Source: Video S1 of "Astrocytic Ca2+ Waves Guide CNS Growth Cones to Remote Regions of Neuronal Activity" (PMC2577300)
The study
The authors grow dissociated hippocampal cells from newborn rats on silicon wafers, as co-cultures of neurons and confluent astrocytes used at 14-24 days in vitro. They use photoconductive stimulation (light on a chosen region plus brief voltage pulses across the wafer) to make neurons there fire without electrodes touching the cells, and ask whether activity at a distance affects axonal growth cones.

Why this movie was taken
To view calcium at low magnification in neurons and astrocytes after stimulation. Cells are loaded with the dye Fluo-4 AM (greyscale, brighter when intracellular calcium is higher). It marks no particular cell type, and nothing in the frames identifies individual cells. Single panel, 10× objective; stimulation 2 s at 10 Hz, no drug mentioned. It covers about 10 s, presented at 7 frames per second; many of the file's 304 frames are repeats (about 76 distinct). No clock, scale bar or stimulus mark is visible in the two frames checked; the stimulated site and pulse time within the movie are not stated.

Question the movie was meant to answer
Does calcium signal change in the culture after stimulation, and if so where and when?

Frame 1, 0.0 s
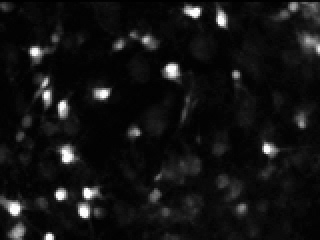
Neurons and astrocytes share this hippocampal culture, and both use cytosolic calcium as a signal, but by different routes. A neuron that fires opens voltage-gated calcium channels, so its calcium climbs within milliseconds of a spike, builds up during a train and takes seconds to be pumped out. Astrocytes fire no action potentials. In other cultures they answer transmitters such as glutamate or ATP, largely by releasing calcium from the endoplasmic reticulum, typically seconds later, and can pass the signal to neighbours. Driving a chosen group of neurons at 10 Hz for 2 s therefore tests whether calcium rises only there, spreads through synapses, or also recruits glia.

At this moment Fluo-4 is brightest in scattered compact cell bodies, some with short tapering processes, which are probably neurons. Between them lie broader, faint patches, such as those in the lower centre, probably flat astrocytes of the confluent layer, though no marker confirms either identity. Fluo-4 brightness also depends on dye loading and cell thickness, so bright cells are not necessarily active. One frame cannot show whether the culture is at rest or already stimulated; it serves as the reference for later change. The brightest somata look near saturation, which could hide further rises.

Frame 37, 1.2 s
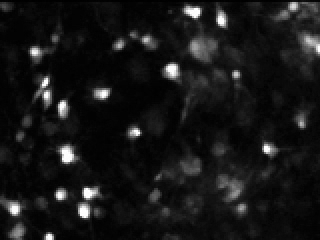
Calcium is already rising in a few compact, probably neuronal cells before most flat cells respond. A small central soma climbs from the first new image, at about 0.1 s, and levels off near saturation by 0.8 s. A slender cell with a tapering process in the left group and compact cells in the upper-right corner rise over the same period. These cells lie far apart, which fits neurons driven or firing together better than a signal passed from cell to cell, although no spikes are resolved. Some somata near the left edge dim from the start instead, as if clearing earlier calcium, though bleaching could contribute.

The flat, probably astrocytic cells start at two separate places. A pair in the lower right brightens from about 0.3 s; a dim cell in the upper centre follows at about 0.7 s, on one side first and then across its second lobe, as fainter areas just below it light up. A lobe of the lower-central patch joins late. Each cell probably releases calcium from its endoplasmic reticulum through IP3 after transmitter binding. With the pulse unmarked, neither response can yet be tied to stimulation.

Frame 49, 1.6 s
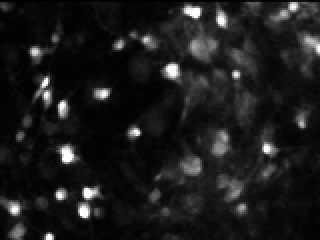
The calcium response is widening around its two starting points and recruiting more of the flat, probably astrocytic layer, still roughly within the right half of the culture. A cell between the lower-right pair and the upper-central cell rises steeply from 1.3 s, in its lower lobe first and then its upper lobe by 1.5 s. It lies closer to the pair, and its lobe facing the pair leads, so a signal spreading from there could have reached it. The lower-central patch climbs strongly too, and fainter, spread-out cells around the upper-central cell and further below it follow by 1.6 s. The earlier responders stay elevated, as expected if calcium release outpaces reuptake into the endoplasmic reticulum.

Delay therefore grows with distance from either starting point, which suggests two fronts that begin to merge. Glial relay through gap junctions or diffusing ATP would produce this order; transmitter from local axons acting with graded delays is not excluded. Calcium rising lobe by lobe suggests regenerative release within each cell. Flat cells in the left half stay dark, while a soma near the upper left and one at the lower-left edge keep dimming.

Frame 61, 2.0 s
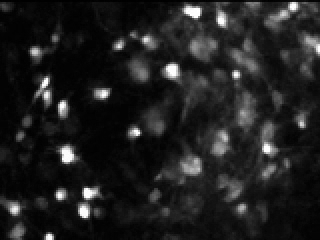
The response is still recruiting flat, probably astrocytic cells, and it now crosses the middle of the culture. Two almost dark cells on its left-hand edge release calcium: the one beside the bright upper-central soma climbs from 1.7 s, and the one below it follows by 1.9 s, its lower lobe brightest at 2.0 s. Toward the right, a long cell rises throughout, strongest in its lower part, as does the cell above the bright right-hand soma. A tapered cell beyond them begins to brighten late.

These late starts on both flanks continue the spread away from the two starting points. Relay between glia or a diffusing transmitter such as ATP would give this order; weaker transmitter input at the margins, slowing IP3 build-up, could also do so. The upper-central early responder has dimmed slightly, perhaps as calcium reuptake begins to exceed release. Flat cells at the far left remain dark. Among compact cells there, a dim pair has crept up slowly since the start while two somata keep losing signal, so neuron-like cells do not follow the front.

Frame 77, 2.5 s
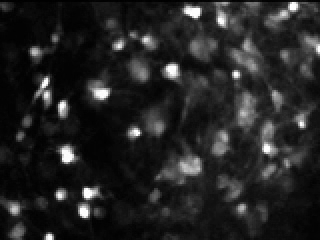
The calcium response is still moving outward into new cells while some early responders start to recover. On the left, a dim cell against a saturated soma begins to rise at about 2.4 s and is clearly brighter by 2.5 s, as does a faint rounded cell nearer the top edge. Both lie beyond the cells that marked the left-hand front at 2.0 s. On the right, a tapered cell with a thin process, which had just begun to rise, climbs nearly to its plateau, and a spread-out cell beyond the bright right-hand soma emerges by 2.5 s.

Late recruitment on both flanks strengthens the outward trend. It fits a signal passed between glia, or a diffusing transmitter such as ATP, but weaker synaptic drive at the margins would give similar delays. The flank of the lower-central patch also keeps rising, so filling in continues. The upper-central cell and the area below it fade slowly, consistent with calcium reuptake. Flat cells at the far left remain dark; the soma at the lower-left edge dims further, ahead of any glial response there.

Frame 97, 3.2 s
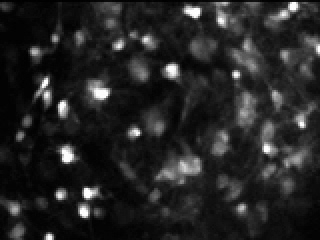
The calcium response keeps spreading outward, now reaching flat, probably astrocytic cells well into the left of the culture, while its earliest responders recover. The cell against the saturated left-hand soma keeps rising. Beyond it, nearer the upper left, a previously dark cell appears by about 3.0 s and is clear by 3.2 s. Another lights up at the top edge, and a long, thin cell left of the lower-central patch brightens from about 2.9 s, its upper and middle parts first. On the right, the spread-out cell beyond the bright soma climbs strongly, and a rounded cell below it follows.

On the left, delay grows with distance over three successive groups, and the front covers about four soma widths per second. If these somata are 10-15 µm across, that is roughly 40-60 µm/s, faster than the 9-23 µm/s reported for mechanically triggered waves in cultured astrocytes (PMC5640625). The order favours relay between glia or diffusing ATP, but the speed leaves room for graded synaptic drive.

The flank of the lower-central patch nearly catches up with its bright core. The upper-central cell dims further and the left-hand cells that rose around 2.0 s begin to fade, so reuptake roughly follows the order of activation. Compact cells at the far left are not all steady: the dim pair creeps up, while the soma at the lower-left edge keeps dimming.

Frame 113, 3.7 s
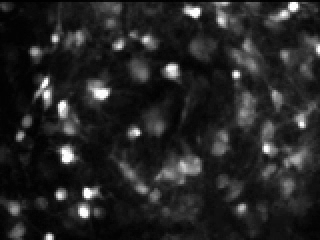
The calcium response has now reached the far left of the culture, where flat, probably astrocytic cells rise among the compact somata. A dark cell just below an elongated bright soma begins to rise at 3.4 s and is bright by 3.7 s. Another keeps climbing beside the somata near the upper left. Some compact cells brighten with them, including the lower cell of the far-left pair, the small soma nearest the upper-left cells and a slender soma beside the elongated one. They could be neurons responding as the front arrives, or somata lying over glia that light up.

The long, thin cell left of the lower-central patch shows calcium release travelling within a cell: its upper and middle parts reach half of their rise at about 3.2-3.3 s, and its lower end 0.2-0.3 s later, yet that end becomes the brightest by about 3.6 s. The area around its upper end was already brightening by about 2.7-2.9 s, so a signal entering there through gap junctions or from diffusing ATP fits. The brighter lower end may hold more releasable calcium or simply be thicker.

Behind this front, the upper-central cell and the left-hand cells active around 2.0 s keep fading, consistent with calcium reuptake and extrusion.

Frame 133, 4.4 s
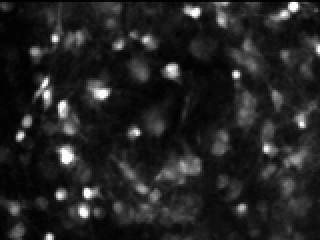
The calcium response now moves into the lower margin of the culture. Flat, probably astrocytic cells to the left of the faint, granular area there, and a rounded cell at their left-hand end, begin to rise at 4.0-4.2 s and are distinct by 4.4 s, while the left side of the granular area itself is still filling in. Cells below a saturated left-hand soma rise in the same period. Cells along this stretch start within about 0.3 s of each other, with no strict sequence along it, as if the front reaches it broadside from the active cells above.

This continues the outward spread and fits relay between glia or diffusing ATP, with small differences in sensitivity scattering the start times. If the train began near the first rises and playback is real time, these cells start after it ended. That allows relay, but slow IP3 build-up could also explain it.

Both compact cells of the far-left pair now climb more steeply, perhaps neurons firing late. The upper-central cell has nearly faded into the background and the left-hand cells active around 2.0 s keep dimming, so calcium clearance continues behind the front.

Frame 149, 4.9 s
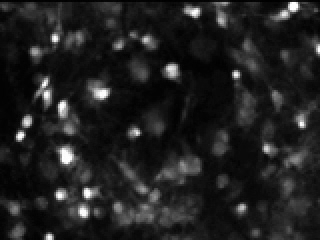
The calcium response is now split between a right half that is recovering and left and lower margins that are still being recruited. Along the lower margin, the rounded cell and the cells just right of it keep rising, and the granular area beside them holds or still brightens, so the whole margin is active together. The cell below the saturated left-hand soma brightens further, and a faint area among the compact somata beneath it emerges from about 4.5 s. A broad, faint patch also appears near the upper-left edge.

On the right, the long cell, the cell above the bright soma and a crescent-shaped cell in the lower right fade, consistent with calcium reuptake and extrusion. Yet a rounded cell at the lower right edge brightens steadily within this recovering region. The main front passed nearby earlier and does not explain it, so delayed local input or lower sensitivity probably contributes.

Both cells of the far-left pair keep climbing over several frames. That gradual rise could be neuronal firing, but slow store release in glia is equally possible.

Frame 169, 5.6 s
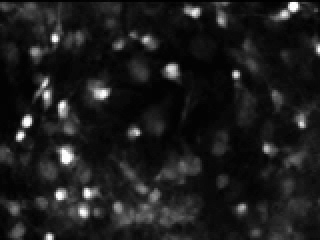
The calcium response has reached the left edge of the culture while clearance takes over across the right. A large, rounded, probably astrocytic cell beside the saturated left-hand soma was barely visible at 4.9 s and is distinct by 5.4 s; a cell at the far-left edge climbs over the same period. The small, faint cell between them rises only slightly, so neighbours differ in how strongly they respond; uneven sensitivity or store content could explain this under either gap-junction relay or diffusing ATP. Near the upper left, the broad patch strengthens and another faint patch emerges closer to the edge, and a cell among the lower-left somata joins.

On the right, the long cell, the group above it and the spread-out cell beyond the bright soma keep fading, and the lower-central patch now dims too. Many compact somata lose some signal as well, so bleaching may add a little, but the flat cells fall much further; reuptake and extrusion probably dominate. The upper cell of the far-left pair continues its slow climb towards saturation, which still does not separate neuronal firing from store release.

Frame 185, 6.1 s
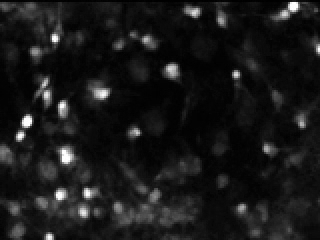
Calcium clearance now follows recruitment into the left of the culture, while only a few cells are still joining the response. The cell below the elongated bright soma and those beside the upper-left soma, active since about 3.0-3.5 s, dim steadily, and the latter have lost more than half of their rise. Recovery in the order of activation suggests that each cell runs its own limited transient, ended by reuptake and extrusion, with IP3 breakdown or receptor inactivation probably helping to stop release.

At the far-left edge, a cell keeps brightening, as do a rounded cell among the lower-left somata and a faint area beside it. In the recovering lower right, an elongated cell and a faint patch near the late rounded cell also rise. This small late cluster could reflect local relay or shared delayed input.

The lower cell of the far-left pair dims slightly while its partner stays near saturation, so the two are not in lockstep.

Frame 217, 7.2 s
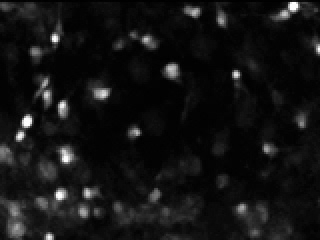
Calcium clearance now dominates almost everywhere, and the main cells still rising are in the lower-left corner. The rounded cell at the bottom there brightens steadily from 6.1 to 7.2 s, with a smaller rise in the cell just above it. Both were bright at 0.0 s and dimmed before this, so they, or glia lying over them, rise after an earlier decline. This corner is among the last places reached, which fits the outward trend, but relay and slower local responses remain indistinguishable.

The long, thin cell left of the lower-central patch loses most of its signal by about 6.8 s, and the patch and the area below it also fade. The later-recruited rounded cell beside the saturated left-hand soma is still on its plateau, so recovery broadly follows activation, probably through reuptake and extrusion.

Two compact somata in the lower left dim clearly, one already by about 6.5 s, while a neighbour stays bright. Some of their brightness was therefore probably elevated calcium, whether neuronal or glial. In the lower right, the elongated cell rises to a plateau at about 6.7 s, so that late cluster has not yet joined the general recovery.

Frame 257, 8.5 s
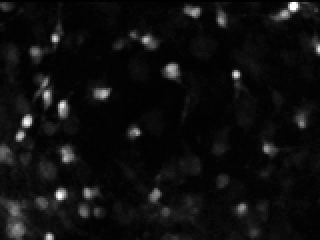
Calcium clearance now reaches the late responders, so the response is ending across most of the culture. In the lower right, the elongated cell that had plateaued by 7.2 s fades to a faint outline by 8.5 s, and the patch beside it nearly disappears. Cells along the lower margin, including the leftmost rounded one, sink toward background, and the large rounded cell at left dims steadily. Late and early responders thus both recover within seconds, as expected if store release stops and reuptake and extrusion take over.

The compact soma beside that rounded cell loses about a third of its brightness, so it was probably partly elevated calcium, though an overlying glial cell could contribute. Many other compact somata also dim, while a few do not change or even brighten. Bleaching could cause part of a shared decline, but this unevenness points to cell-specific calcium as well.

Recruitment has almost stopped: a faint oval cell above the far-left pair emerges, and a compact cell below the end of the long, thin cell brightens a little although the flat cells around it are recovering. The rounded cell in the lower-left corner stays high. The stragglers at the left margin fit the outward trend without separating relay from slow local responses.

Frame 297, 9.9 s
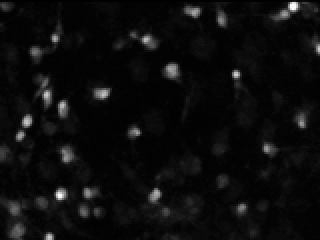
The last responders at the left margin are now clearing calcium, so almost every transient in the culture has passed its peak. The large rounded cell fades to near background by about 9.4 s, the far-left edge cell dims steadily, and the rounded cell in the lower-left corner finally falls. The faint oval straggler also weakens. The main exception is the compact cell below the lower end of the long, thin cell, which brightens clearly after the surrounding glia have recovered, perhaps a neuron firing on its own.

Both far-left compact cells decline together, the upper one leaving its plateau. Their slow rise and fall resemble the flat cells' transients more than a brief spike train, but prolonged firing remains possible. Most compact somata are now dimmer than at 0.0 s, typically by about 40%, whereas a few are as bright or brighter. Bleaching may share in the decline, together with calcium clearance.

Overall, calcium rose outward from two places in the right and centre, last at the left margin, then recovered in roughly that order. This fits glial relay or diffusing ATP over patchy sensitivity. With no pulse mark, cell marker or blocker, neither stimulation as the trigger nor the route is proven.

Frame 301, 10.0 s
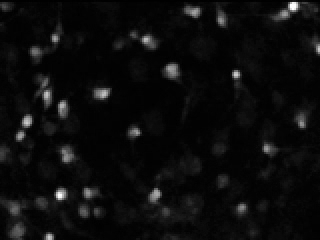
Calcium did not visibly change in any cell over this last 0.1 s; the small differences at the left are no larger than frame-to-frame flicker. That is expected, because reuptake and extrusion have been lowering these signals over seconds. The far-left edge cell and the rounded cells of the lower-left corner still stand above the dark surroundings, so the recording ends before clearance there is shown to be complete. Most compact somata remain visible but dimmer than at the start, from calcium clearance, bleaching or both; only a few kept or gained brightness.

The movie therefore answers where and when calcium changed: first in a few scattered compact cells, then mostly in flat, probably astrocytic cells, outward from two places in the right and centre to the left and lower margins, each rising and falling within seconds. It cannot show what started this. Marking the pulse, identifying the cells and blocking gap junctions or ATP receptors would help separate glial relay from delayed responses to neuronal transmitter.

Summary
Neurons and astrocytes share this culture. In other cultures, firing neurons admit calcium through voltage-gated channels, whereas astrocytes answer transmitter mainly by releasing calcium from the endoplasmic reticulum. Here Fluo-4 showed two phases: early rises in a few scattered compact, probably neuronal cells, then a slow, many-celled response in flat, probably astrocytic cells. No marker confirms identity.

A central soma rose from about 0.1 s, with others at the left and in the upper-right corner. Flat cells started at two places, a lower-right pair from about 0.3 s and an upper-central cell from about 0.7 s. From these, recruitment spread over the right and centre by 2.5 s, reached the far-left somata at 3.4-3.7 s, the lower margin at 4.0-4.9 s and the left edge by 5.4 s. The lower-left corner kept rising until 7.2 s. On the left, delay grew with distance, at about a seventh of the field width per second.

Flat cells rose and fell over seconds, broadly in order of activation, probably as release stopped and reuptake and extrusion took over. By 10.0 s most were near or below their starting level. The order fits glial relay or diffusing ATP; graded delays in local responses to transmitter are not excluded.

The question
Partly answered. Calcium signal clearly changed: few flat cells stand out at 0.0 s, many on the right and centre are bright at 2.5 s, the left and lower margins have joined at 4.4 s, activity is mainly left and along the bottom at 7.2 s, and most has gone at 10.0 s. So where and when in the movie are answered well.

Whether stimulation caused it is not, because neither pulse, stimulated site nor unstimulated baseline is shown. Delay from the pulse is therefore unknown, although seven distinct images per second over about 10 s fit real-time playback. Neuronal responses are poorly resolved: bright somata near saturation could hide rises, and their later dimming, typically about 40%, mixes calcium clearance with possible bleaching.

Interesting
1. The train may have been under way, or just over, when the movie begins. Three compact cells near the left edge lose about 30% of their brightness by 2.5 s, while the central soma rises within 0.8 s and stays high until about 2.5 s. An upper-right corner cell rises about a quarter, then falls to a third of its start by 5 s. Confidence is low to moderate; bleaching or spontaneous activity could contribute. A marked pre-pulse baseline at lower exposure would test it.

2. The front spreads outward from two foci, yet a late lower-right cluster rises while its surroundings recover. Its speed, roughly 40-60 µm/s if the somata are 10-15 µm across, exceeds the 9-23 µm/s reported for mechanically triggered waves in cultured astrocytes, carried by gap junctions nearby and ATP further out (PMC5640625). The order is clear, the speed approximate and the mechanism uncertain. The same study reports that no intercellular waves were seen in an unstimulated culture under carbenoxolone and that they returned on washout, but no blocker was tested here. Blocking ATP receptors, gap junctions or glutamate receptors separately, with astrocytes labelled, would discriminate.

3. The long, thin cell left of the lower-central patch brightened along its length, upper and middle parts 0.2-0.3 s before its lower end, which then became brightest. Entry from active neighbours at the upper end, followed by regenerative release, would explain this. Confidence is moderate for the order, low for the cause, which could include overlapping cells. Faster, higher-magnification imaging with IP3 uncaging would test it.

